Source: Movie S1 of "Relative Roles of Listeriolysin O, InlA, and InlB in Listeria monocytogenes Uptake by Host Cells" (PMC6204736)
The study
The authors compare how three proteins of the bacterium Listeria monocytogenes (the toxin listeriolysin O and the surface proteins InlA and InlB) contribute to its attachment to and entry into several human cell types, using deletion mutants and fluorescence microscopy.

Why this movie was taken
It is part of testing whether the hepatocyte lines respond to InlB, whose known host receptor is c-Met. Human HepG2 hepatocytes, most likely, are filmed live at 37°C with purified recombinant InlB; no bacteria are described as added. InlB is added to the medium 5 min after the start, to 1 nM; a "+InlB" label is printed on the last frame. Single panel, transmitted light with no fluorescent marker (DIC in the methods, although the legend says phase contrast), 63× objective. One frame every 20 s for 15 min. Scale bar 10 µm. The black arrow was added by the authors to mark a place to watch.

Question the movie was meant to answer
Does the shape or surface of the cells change after InlB is added, and if so where and when?

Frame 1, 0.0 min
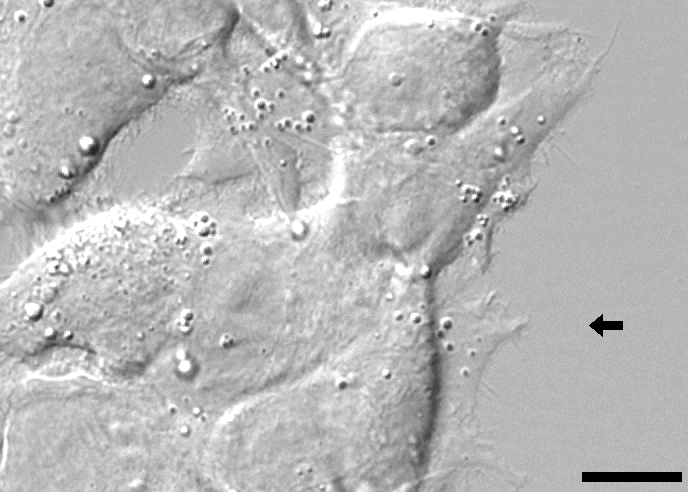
These hepatocytes, probably HepG2, grow as a cohesive island, with thick cell bodies pressed against their neighbours and a free border facing open substrate. There the cells flatten into thin skirts of cytoplasm, where an actin network just under the membrane can push the edge forward or lift it into ruffles. In other work, c-Met, the receptor for hepatocyte growth factor, controls this machinery: InlB binds and activates it, and signalling through PI 3-kinase and Rac leads to Arp2/3-driven actin branching. Listeria exploits this route to enter cells; here the purified protein tests whether the receptor response alone reshapes the surface.

InlB is not due for another 5 minutes, so this is the resting state. The skirt facing the arrow extends beyond the steep side of the cell body, and its margin is concave between pointed corners, with fine spikes that are probably filopodia or retraction fibres. That outline suggests an edge held under tension at a few adhesions rather than a broad advancing lamellipodium, though one frame cannot show motion. The round, highly refractile granules are probably lipid droplets, common in hepatocytes. The cell bodies look intact and spread, without blebbing, leaving a quiet-looking edge for comparison.

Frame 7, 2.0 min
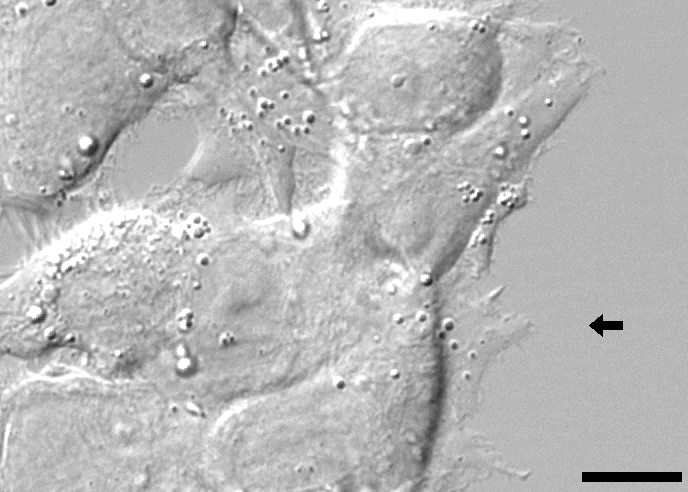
The free edge is already remodelling on its own, before any InlB, so my earlier "quiet-looking" description was too strong. At the outer corner of the upper cell, the long spike present at the start shortens within about a minute, and the thin margin there changes outline from frame to frame. By the arrow, short spikes on the skirt change shape and angle, while its pointed tip shifts outward by only about half a micrometre. Probably, actin polymerisation pushes out small protrusions while retrograde flow and myosin tension pull others back, nearly in balance. That would explain motion without a broad advancing lamellipodium.

The cell bodies and their contacts keep their arrangement, and the granules shift only slightly, as expected from ordinary intracellular traffic. Fine surface ridges and marginal fibres look clearer, but a small focus drift could explain that. A c-Met response will therefore have to exceed this spontaneous turnover, through larger, faster or more sustained protrusion.

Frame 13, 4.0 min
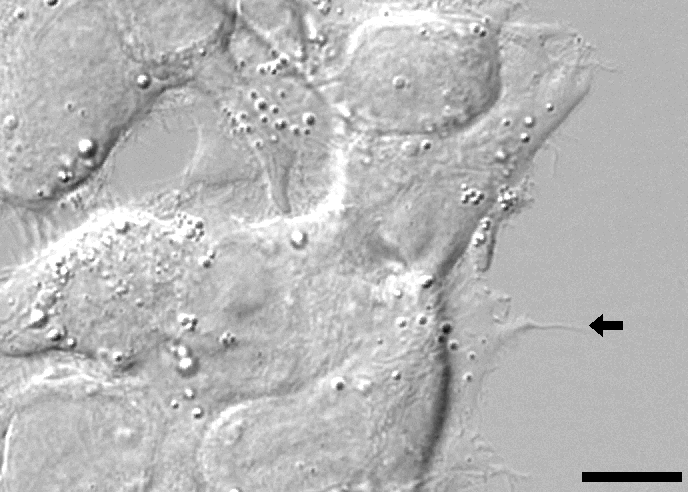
The cell facing the arrow sends out a long, slender protrusion, probably a filopodium, before InlB is due. It grows from the pointed tip of the skirt into open substrate, from about 1 µm at 2.3 min to 5 µm at 3.3 min, a fairly steady rate near 4 µm/min. Growth then appears to slow, with a visible length near 6 µm at 4.0 min, but its end now meets the authors' arrow, which may hide the tip. A retraction fibre is unlikely, because the tip advances while the skirt behind it does not withdraw by a matching amount. The shaft bends and then straightens, so it is probably not firmly attached along its length. In other cells, formins or Ena/VASP elongate such protrusions at the tip, while fascin bundles the actin.

Spontaneous protrusion here is thus larger than the near-balance I described earlier. A filopodium alone cannot mark c-Met activation; broad ruffling or lamellipodial spreading would be stronger evidence. Cell contacts hold, but the steep face of the cell body behind the skirt has crept outward by nearly 1 µm since the start, about 0.2 µm/min. Surface ridges sharpen elsewhere, though focus drift could account for that.

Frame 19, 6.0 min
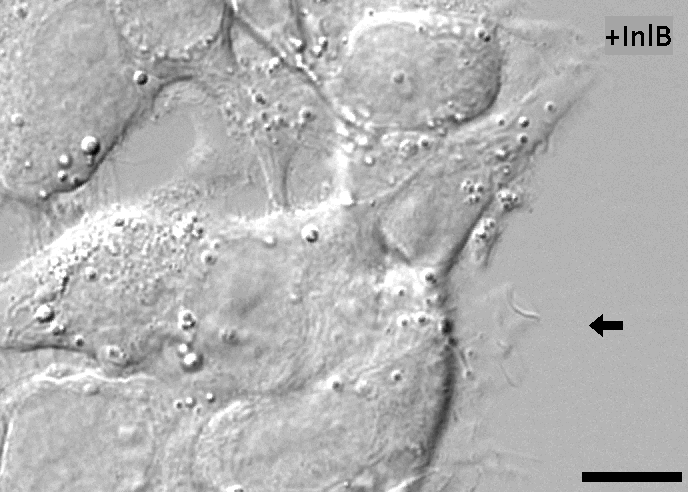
The cell at the arrow loses the filopodium it had just built, and its skirt begins to change character. The filopodium first lengthens to about 9 µm by 4.3 to 4.7 min and is already swinging aside when the "+InlB" label appears at about 4.7 min. Its free end then curls back toward the cell between 5.0 and 5.3 min and is gone as a long process by 5.7 min. Tip assembly has probably slowed while retrograde actin flow and myosin reel in a poorly anchored shaft, although fluid movement during addition could help push it over. A step in illumination between 4.7 and 5.0 min suggests that the addition was made then, so the first bending cannot be credited to InlB, and the collapse could be ordinary filopodial turnover.

By 5.7 min the pointed, concave margin near the old filopodium has blunted into a wider, faint front, and at 6.0 min it carries a short, curved fold, perhaps a first small ruffle. Early c-Met-driven Rac activity could produce this, but the change is small and under a minute old. Focus has probably shifted toward the upper cell surfaces, so the skirt's fainter outline is not evidence of withdrawal. The cells keep their contacts.

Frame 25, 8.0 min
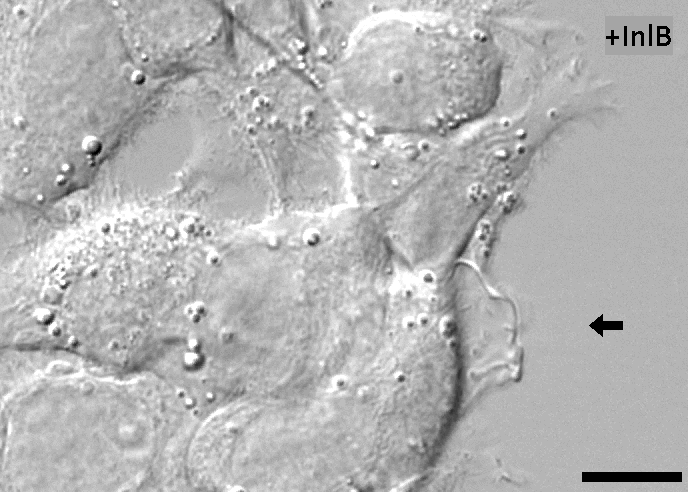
The cell at the arrow now makes the kind of protrusion it lacked before InlB: a broad lamellipodium whose margin lifts into a ruffle. The short fold fades by 6.3 min while the faint front widens along the border, and by 6.7 min a continuous, rounded sheet reaches about 10 µm from the cell body, replacing the concave, spiky edge. Its margin rises into a sharp ridge by 7.0 min, while contrast elsewhere barely changes, so focus drift is an unlikely cause. The ridge then lengthens around the sheet and moves back by roughly 2 µm, and its lower part crumples by 8.0 min.

Probably, Rac and Arp2/3 build a branched actin sheet whose poorly anchored edge is folded back by retrograde flow and membrane tension. In PC-3 cells, Rac1 activation gives the same order, flat extension and then peripheral ruffling (PMC4029798). Onset one to two minutes after the label fits c-Met signalling, without proving it.

The neighbouring outer corner also pushes out a thin, rounded sheet by 7.7 min, which fans into a ribbed sheet by 8.0 min, about 2 µm beyond its earlier broad margin. The cells stay in contact, but the body at the arrow moves outward about 1 µm here, roughly twice its earlier pace.

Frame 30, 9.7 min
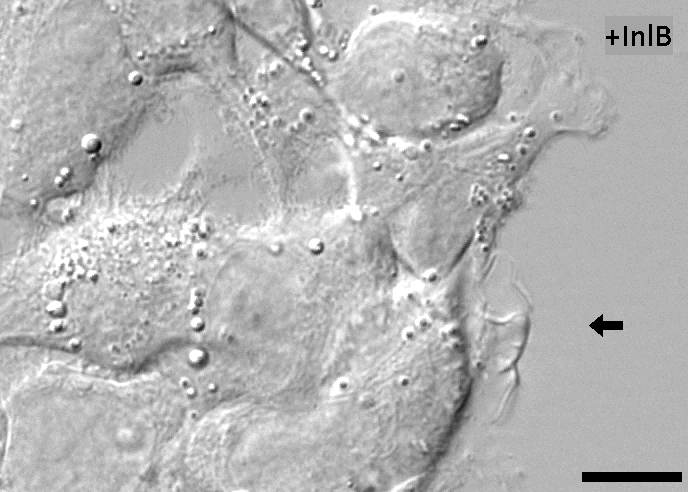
The cell at the arrow is now ruffling in cycles. The first ridge sweeps back 3 to 4 µm between 8.0 and 8.7 min, stalls about 2 µm from the cell body and fades by 9.7 min. Before it is gone, a new thin sheet has spread beyond it by 8.7 min, reaching about 9 µm from the cell body. By 9.0 to 9.3 min that sheet raises its own ridge, which starts moving inward.

Actin assembly at the edge probably persists while each poorly anchored sheet lifts and is carried rearward, so Rac and Arp2/3 activity appears sustained. Such folds can close into macropinosomes in other cells, but no vesicle is evident here.

The neighbouring outer corner, which had fanned into a ribbed sheet, fills out into a broad, rounded lamella with faint ruffles by 9.3 to 9.7 min. Farther down the border, a short curved ruffle stands up at 9.3 min and is gone by 9.7 min. Several responding sites strengthen the case for InlB acting through c-Met, though a control is still missing. Contacts hold, and the largest remodelling is at the free border, where the cell body at the arrow also keeps advancing, by about 2.5 µm since the start.

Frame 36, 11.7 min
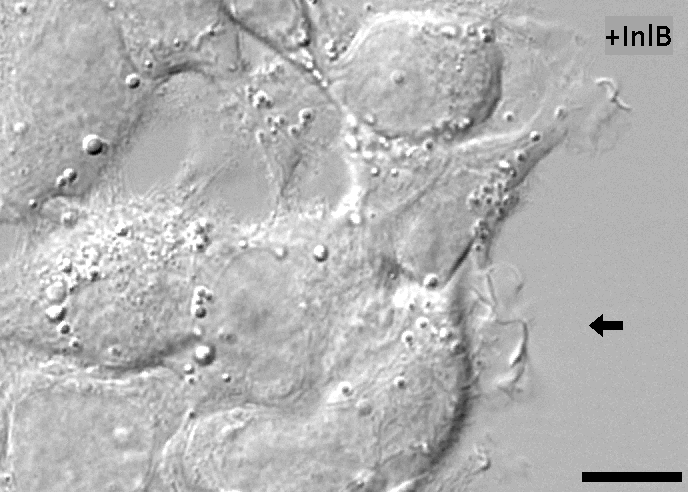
The ruffling at the arrow now looks like a repeating cycle of roughly two minutes. The second ridge sharpens into a continuous fold at 10.0 min, then crumples and is swept to within 2 to 3 µm of the cell body by 10.7 min. By then a third faint sheet already reaches about 8 µm into open substrate; its margin rises as a ridge at 11.0 min, then drifts back about 2 µm and breaks up by 11.7 min.

New sheets have thus become distinct near 6.7, 8.7 and 10.7 min. The later ones emerge just outside the receding fold, not from the cell body, so actin assembly probably restarts in a thin layer left outside each fold as it is carried back. A rounded swelling in the collapsing fold at 10.7 min does not persist, so it gives no evidence of a macropinosome.

The neighbouring outer corner also raises short ridges and re-extends thin sheets, and the small ruffle farther down the free border returns by 10.7 min and enlarges at 11.0 min. More active sites and sustained cycling fit continued c-Met to Rac signalling, still without a control. Cell contacts hold; clearer internal outlines probably reflect a focus shift.

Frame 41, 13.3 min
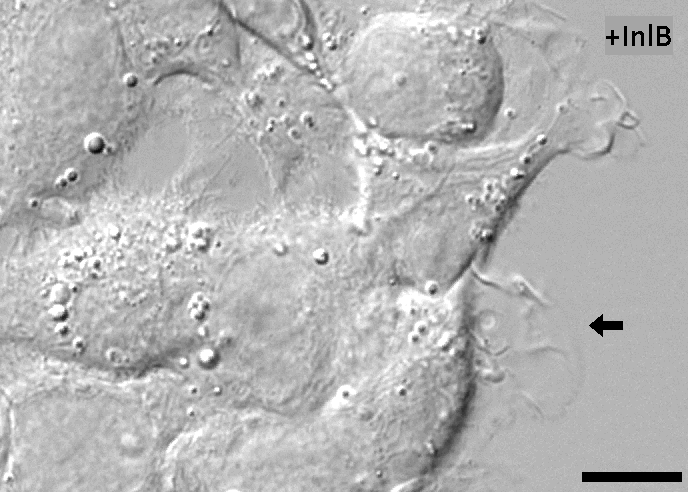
The cell at the arrow completes another collapse and then spreads its largest sheet yet. The third ridge curls on itself at 12.0 min, is drawn to about 4 µm from the cell body by 12.3 min and shrinks to a crumpled remnant about 3 µm out by 13.0 min. A new sheet is evident by 12.7 min, while that remnant is still present, keeping the roughly two-minute rhythm, and reaches about 11 µm by 13.3 min. This time its rim stays smooth and thin while short ridges rise behind it, so assembly at the edge is probably outrunning retrograde flow for now; folding need not begin at the margin.

Where the old folds collapsed, a round body about 1.5 to 2 µm across appears by 12.7 to 13.0 min and persists at 13.3 min. It is the first plausible macropinosome here, formed if a fold closed over medium, but without a fluid tracer it could still be a curled fold.

The outer corner rounds into a lobe rimmed by a thick ruffle, whereas the small ruffle farther down fades. Repeated large protrusions, still confined to the free border, fit continued c-Met signalling.

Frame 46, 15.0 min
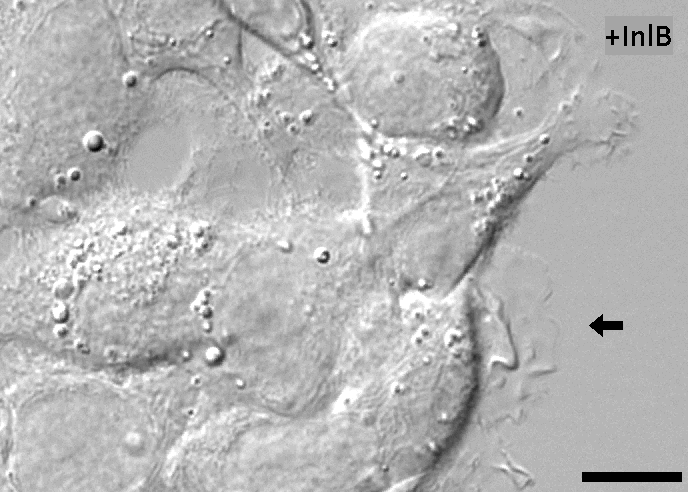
The cell at the arrow folds back its largest sheet and starts another, a fifth round since InlB. The smooth rim did not hold: the short ridges behind it join by 13.7 min, and by 14.0 min one continuous fold outlines the sheet about 6 µm from the cell body. That fold moves in at just under 2 µm/min until 14.7 min, then its lower part disappears. A new sheet is emerging just beyond it by 14.7 min, keeping the two-minute rhythm, and reaches about 8 µm by 15.0 min. Retrograde flow has probably overtaken edge assembly again while Rac and Arp2/3 reseed actin outside.

The suspected macropinosome dwindles to a small bright spot by about 14.3 min, so uptake remains unproven. The outer corner's thick ruffle crumples into a thin, frilled sheet, and a ruffle reappears farther down the border. About eight minutes of repeated ruffling exceeds the earlier filopodial activity and fits sustained c-Met signalling, but without an untreated control InlB's causal role is only inferred.

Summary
These hepatocytes, probably HepG2, form a cohesive island whose thin free border is shaped by actin assembly, retrograde flow and adhesion. Before InlB, the cell at the arrow had a concave, spiky skirt and extended a filopodium at about 4 µm/min from 2.3 to 3.3 min. It was about 9 µm long when the "+InlB" label appeared near 4.7 min, was already bending, and collapsed by 5.7 min.

The spiky margin then blunted, and by 6.7 min the cell had spread a broad sheet whose margin lifted into a ruffle at 7.0 min and swept back. New sheets were distinct near 6.7, 8.7, 10.7, 12.7 and 14.7 min, reaching about 8 to 11 µm and emerging just outside the previous fold. The neighbouring outer corner pushed out a thin sheet from about 7.7 min and became a ruffling lamella by 9.3 min; small ruffles came and went farther down the border. Probably, InlB activates c-Met, and PI 3-kinase and Rac drive Arp2/3 to build branched actin that poorly anchored edges cannot hold. Cells stayed in contact throughout, while the body at the arrow moved outward by about 3 µm.

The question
Yes, the surface changes after InlB is added. Filopodial activity gives way to broad, recurrent lamellipodia and ruffles at the free border. The change begins at the arrow one to two minutes after the label and continues to 15.0 min, with the outer corner following from about 7.7 min. Frames at 0.0 and 4.0 min show the spiky edge and filopodium; those at 8.0, 11.7 and 15.0 min show ruffled sheets.

The movie clearly answers whether, where and when this field changes. It only partly answers whether InlB is the cause, because the edge was already active and no buffer control or c-Met inhibition is shown. The study's Hep3B and PLC5 movies also begin large ruffles about two to three minutes after the label, and recombinant InlB is reported to induce ruffling elsewhere (PMC2869327). Both support the link, but those movies lack a buffer control too. It does not test bacterial uptake.

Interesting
1. Sheets at the arrow restart about every two minutes. This could reflect delayed feedback between Rac activity, adhesion and membrane tension. I am fairly confident of the rhythm over five rounds, within the 20-second sampling, but not of its cause. Kymographs from many cells with Rac and actin reporters, with or without myosin inhibition, would test it.

2. The steep edge of the cell body at the arrow advances about 3 µm over the movie. It creeps at about 0.2 µm/min before InlB, speeds up to about 0.45 µm/min from 6.3 to 10.0 min, during the first ruffling rounds, and then slows. Slow spreading or pushing by neighbours may therefore be independent of InlB, with a transient boost when ruffling starts. Confidence is moderate, since focus varies, although the boost remains after subtracting the small movement of the neighbouring round cell. Tracking labelled nuclei and membranes with and without InlB would separate these.

3. Large ruffles form at the outer border, while cell margins around the internal gap show nothing comparable. Those margins are not inert: part of a thin skirt there loses its texture between about 6 and 8 min, perhaps by thinning or withdrawing, though focus could contribute. Receptor access, contact inhibition or local Rac control could confine the ruffling. Confidence is low to moderate because this is one field and focus varies. Imaging labelled InlB, surface c-Met and active Rac, then repeating after opening a wound edge, would distinguish them.

